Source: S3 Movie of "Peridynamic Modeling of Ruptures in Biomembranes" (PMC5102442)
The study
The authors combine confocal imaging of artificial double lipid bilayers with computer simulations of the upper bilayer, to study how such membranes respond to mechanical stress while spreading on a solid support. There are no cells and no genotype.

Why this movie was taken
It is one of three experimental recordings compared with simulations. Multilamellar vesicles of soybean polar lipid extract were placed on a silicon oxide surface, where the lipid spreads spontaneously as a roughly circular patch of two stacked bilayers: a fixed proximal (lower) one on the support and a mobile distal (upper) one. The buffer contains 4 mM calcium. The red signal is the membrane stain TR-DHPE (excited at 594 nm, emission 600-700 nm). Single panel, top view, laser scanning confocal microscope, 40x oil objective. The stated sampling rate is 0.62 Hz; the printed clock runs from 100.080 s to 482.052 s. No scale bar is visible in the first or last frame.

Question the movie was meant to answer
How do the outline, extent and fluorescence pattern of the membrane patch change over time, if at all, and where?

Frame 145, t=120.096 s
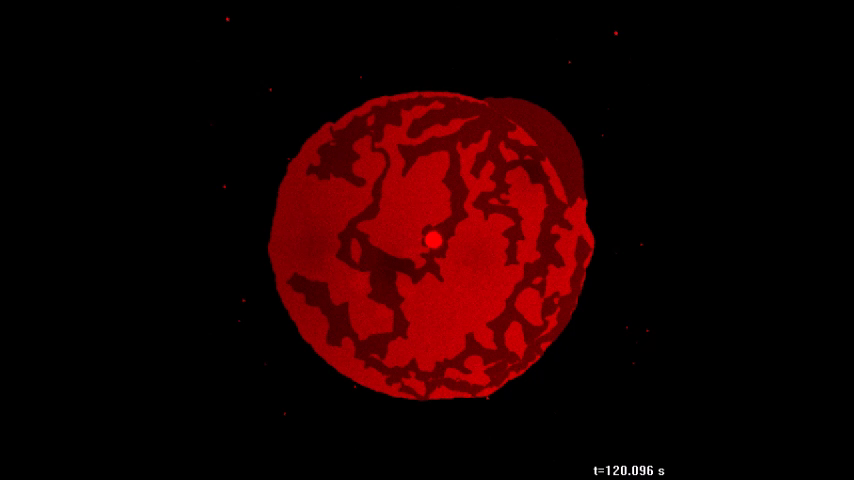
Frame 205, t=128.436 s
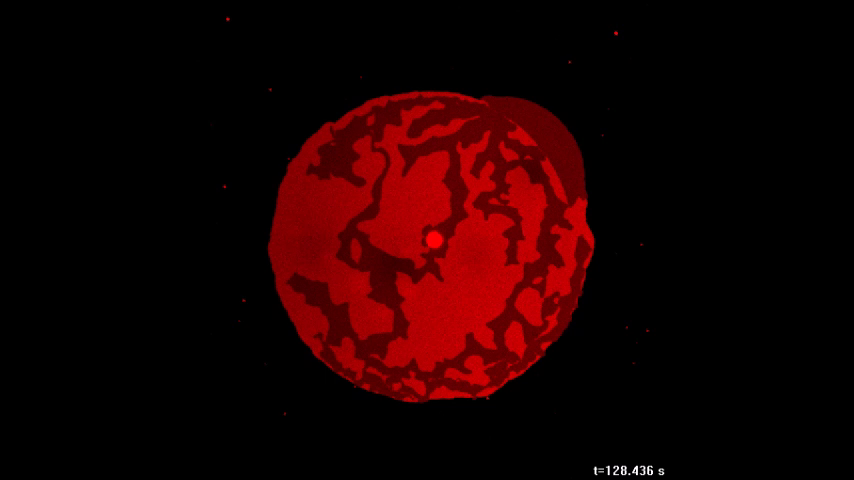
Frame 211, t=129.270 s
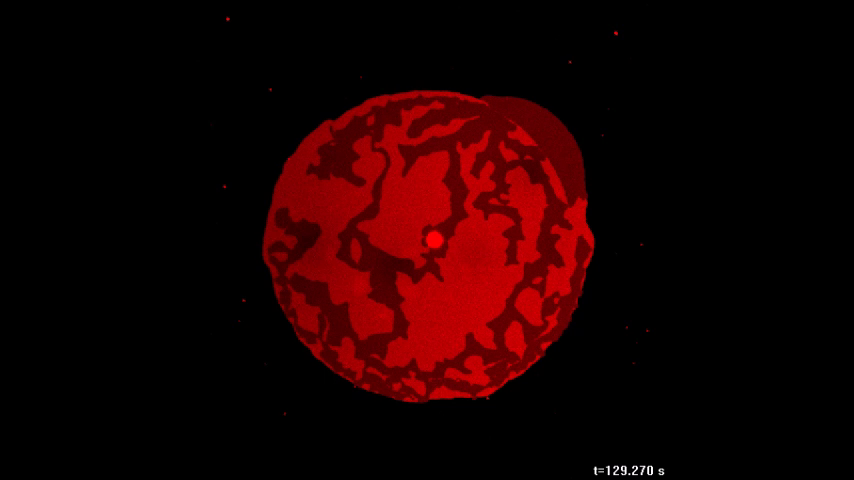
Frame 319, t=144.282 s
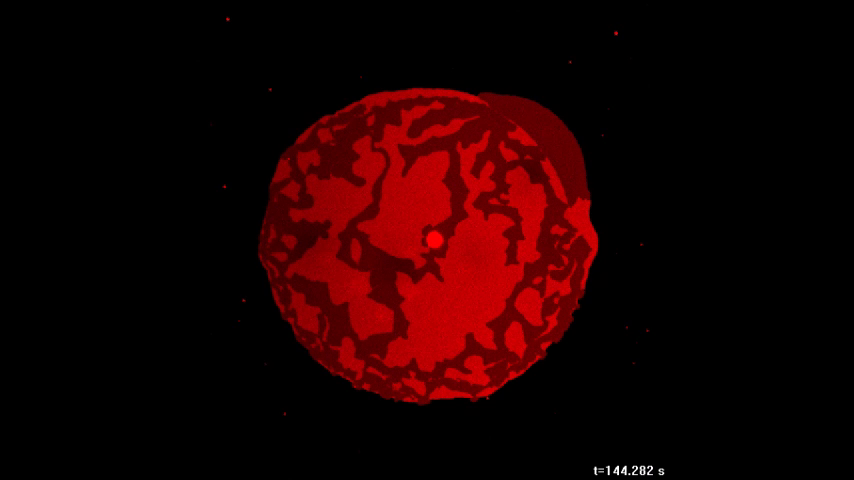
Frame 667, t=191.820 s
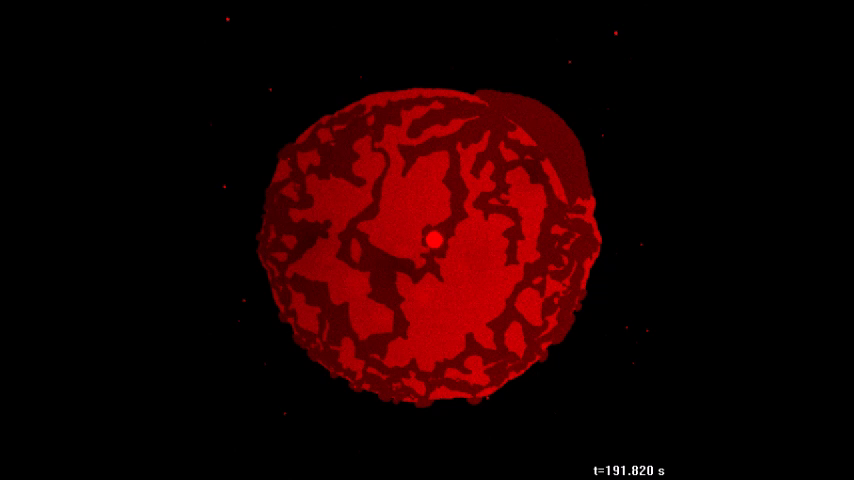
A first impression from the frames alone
Distal sheets surrounded by pores appear to feed a distant rim, so the proximal bilayer may carry lipid rather than be fully fixed. Seen: after 110.922 s pores largely separate the interior distal sheets from the rim, and later most of the rim strip is shredded. Measured in the notes: covered area keeps growing as distal area falls, their sum stays within about 1.5%, and spreading quickens within seconds of interior tears near 287, 398 and 430-432 s. Inference: if thin bridges do not carry the lipid, it must pass through pore edges into the proximal bilayer and push or slide that layer outward under the pores. The background calls the proximal sheet fixed, so a moving proximal layer would change how pore growth, drag and pinning are modelled. Pins could even be dragged along or sheared.

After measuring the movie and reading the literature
Stranded membrane islands shrink while the edge advances
After an artificial upper membrane tears into islands with no visible link to the rim, the islands still lose area while the outer edge advances, which suggests, but does not prove, that their lipid enters the lower membrane that the authors call fixed.

No recording here traces lipid inside the lower bilayer, so the proposed route is untested. Bleached marks or two dyes are needed. What can be checked is whether stranded upper-membrane islands shrink, and whether the rim responds.

When the double bilayer's reservoir runs low, its upper sheet tears. The source paper says the lipid migrates to the edges and calls the lower bilayer fixed. In this movie covered area grew 37%, upper-sheet area fell 37%, and the sum held within about 1%. Later the balance loosens: after about 150 s the outline gained about 5,900 px against 3,200 px lost, so islands cannot be the only measured source.

All three large interior sheets lost area while having no resolved link to the rim, at five of five thresholds before each of three tears. Of those three tears, one has a clear rim response. At 430 s a sheet lost 518 px in about 4 s and the outline gained 479 px in 10 s, the 99th percentile. Net of the usual growth this is about 64% of the loss. The advance was largest at single-bilayer edges, though these are always faster, and clear in six of eight octants; two octants began to rise about one scan before the loss. The 287 and 398 s tears lie within ordinary variation.

Of two other movies, S1 repeats the shrinking: islands fell from 5,052 to 494 px while the outline gained 3,815 px, and a bright strip thickened at the rim. But S1's outline grew almost as fast once the islands were nearly gone, and its sum had earlier fallen 7%. S1 therefore shows islands draining without a visible rim link, not that they alone push the rim. S2 cannot test the route.

Pinned islands did not move. Late S1 dots did not drift where rigid sliding would predict about 2 px; a few early rim dots did move outward. The first reader's dragged pins are not supported. If the lower layer carries lipid, it flows past fixed marks.

I rate flow through the lower bilayer at about 0.6, unseen tubes at 0.2, feeding by reservoir or strain at 0.15, and artefact at 0.05. The paper already reports continued spreading and mentions handle-like bridges; self-spreading is established. What remains new is that isolated, immobile islands lose lipid, with one well-timed rim response.

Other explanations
1. Bridges or tubes below resolution carry the lipid: about 0.2. For: S1 shows many threads, and thin tubes need not reach even 15% of the step. Against: no link at 5 of 5 thresholds; the last S1 island shrinks while its visible threads, judged by eye only, do not reach the rim.

2. The rim is fed mainly by the central reservoir, a small strain or threads, and the 430 s match is largely coincidence: about 0.15. For: rim growth exceeds distal loss late in the main movie and continues in S1 after islands vanish; only 1 of 3 tears is clear; two octants rose slightly before the loss. Against: it does not say where the islands' lost area goes; the reservoir is itself ringed by single bilayer.

3. Segmentation, focus or brightness artefact: about 0.05. For: a 308 s step was caused by my threshold, and the 447.7 s window is unexplained by sheets. Against: distal-lipped edges barely move in the same frames; 15 of 17 debris points are stable to about 0.3 px, two shifted 0.5-0.7 px in x.

4. Strain relaxation in islands: may trigger tears but cannot make S1 islands vanish; not scored separately.

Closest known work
Nearest opened: PMC5102442, same movie. Same: lipid migrates to the edges and patches keep spreading after rupture. Left as new: the large islands have no resolved rim link while they shrink, islands stay fixed, and one tear is followed by rim advance; the route through the proximal layer is only inferred.
PMC5449048 (opened, passages only): names self-spreading of supported bilayers from a bulk source, citing Radler et al. 1995. Differs: no stacked island as source.
PMC4584287, PMC9733850 and PMC9097520: search openings only, not opened.
From memory, not tested: Radler et al. 1995 on sliding bilayers; the group's 2010 paper (reference 1) may discuss transport after rupture. Neither was available here.

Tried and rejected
The outline jump at 308 s was caused by my own threshold change. Interior sums were too noisy (scatter 130-190 px), so single-sheet areas were used. Outward drag of islands: none. Drift of S1 dots: none once the outline slowed, ambiguous earlier near the rim. S2: pores grew from 109 to 4,287 px, outline from 66,377 to 67,743 px, sum down about 1.1%, but the distal sheet is continuous. First draft claims withdrawn: equal rim response in all eight octants, and S1 as evidence that islands alone drive the rim. Literature searches found no direct precedent, but their coverage of physical chemistry is poor.

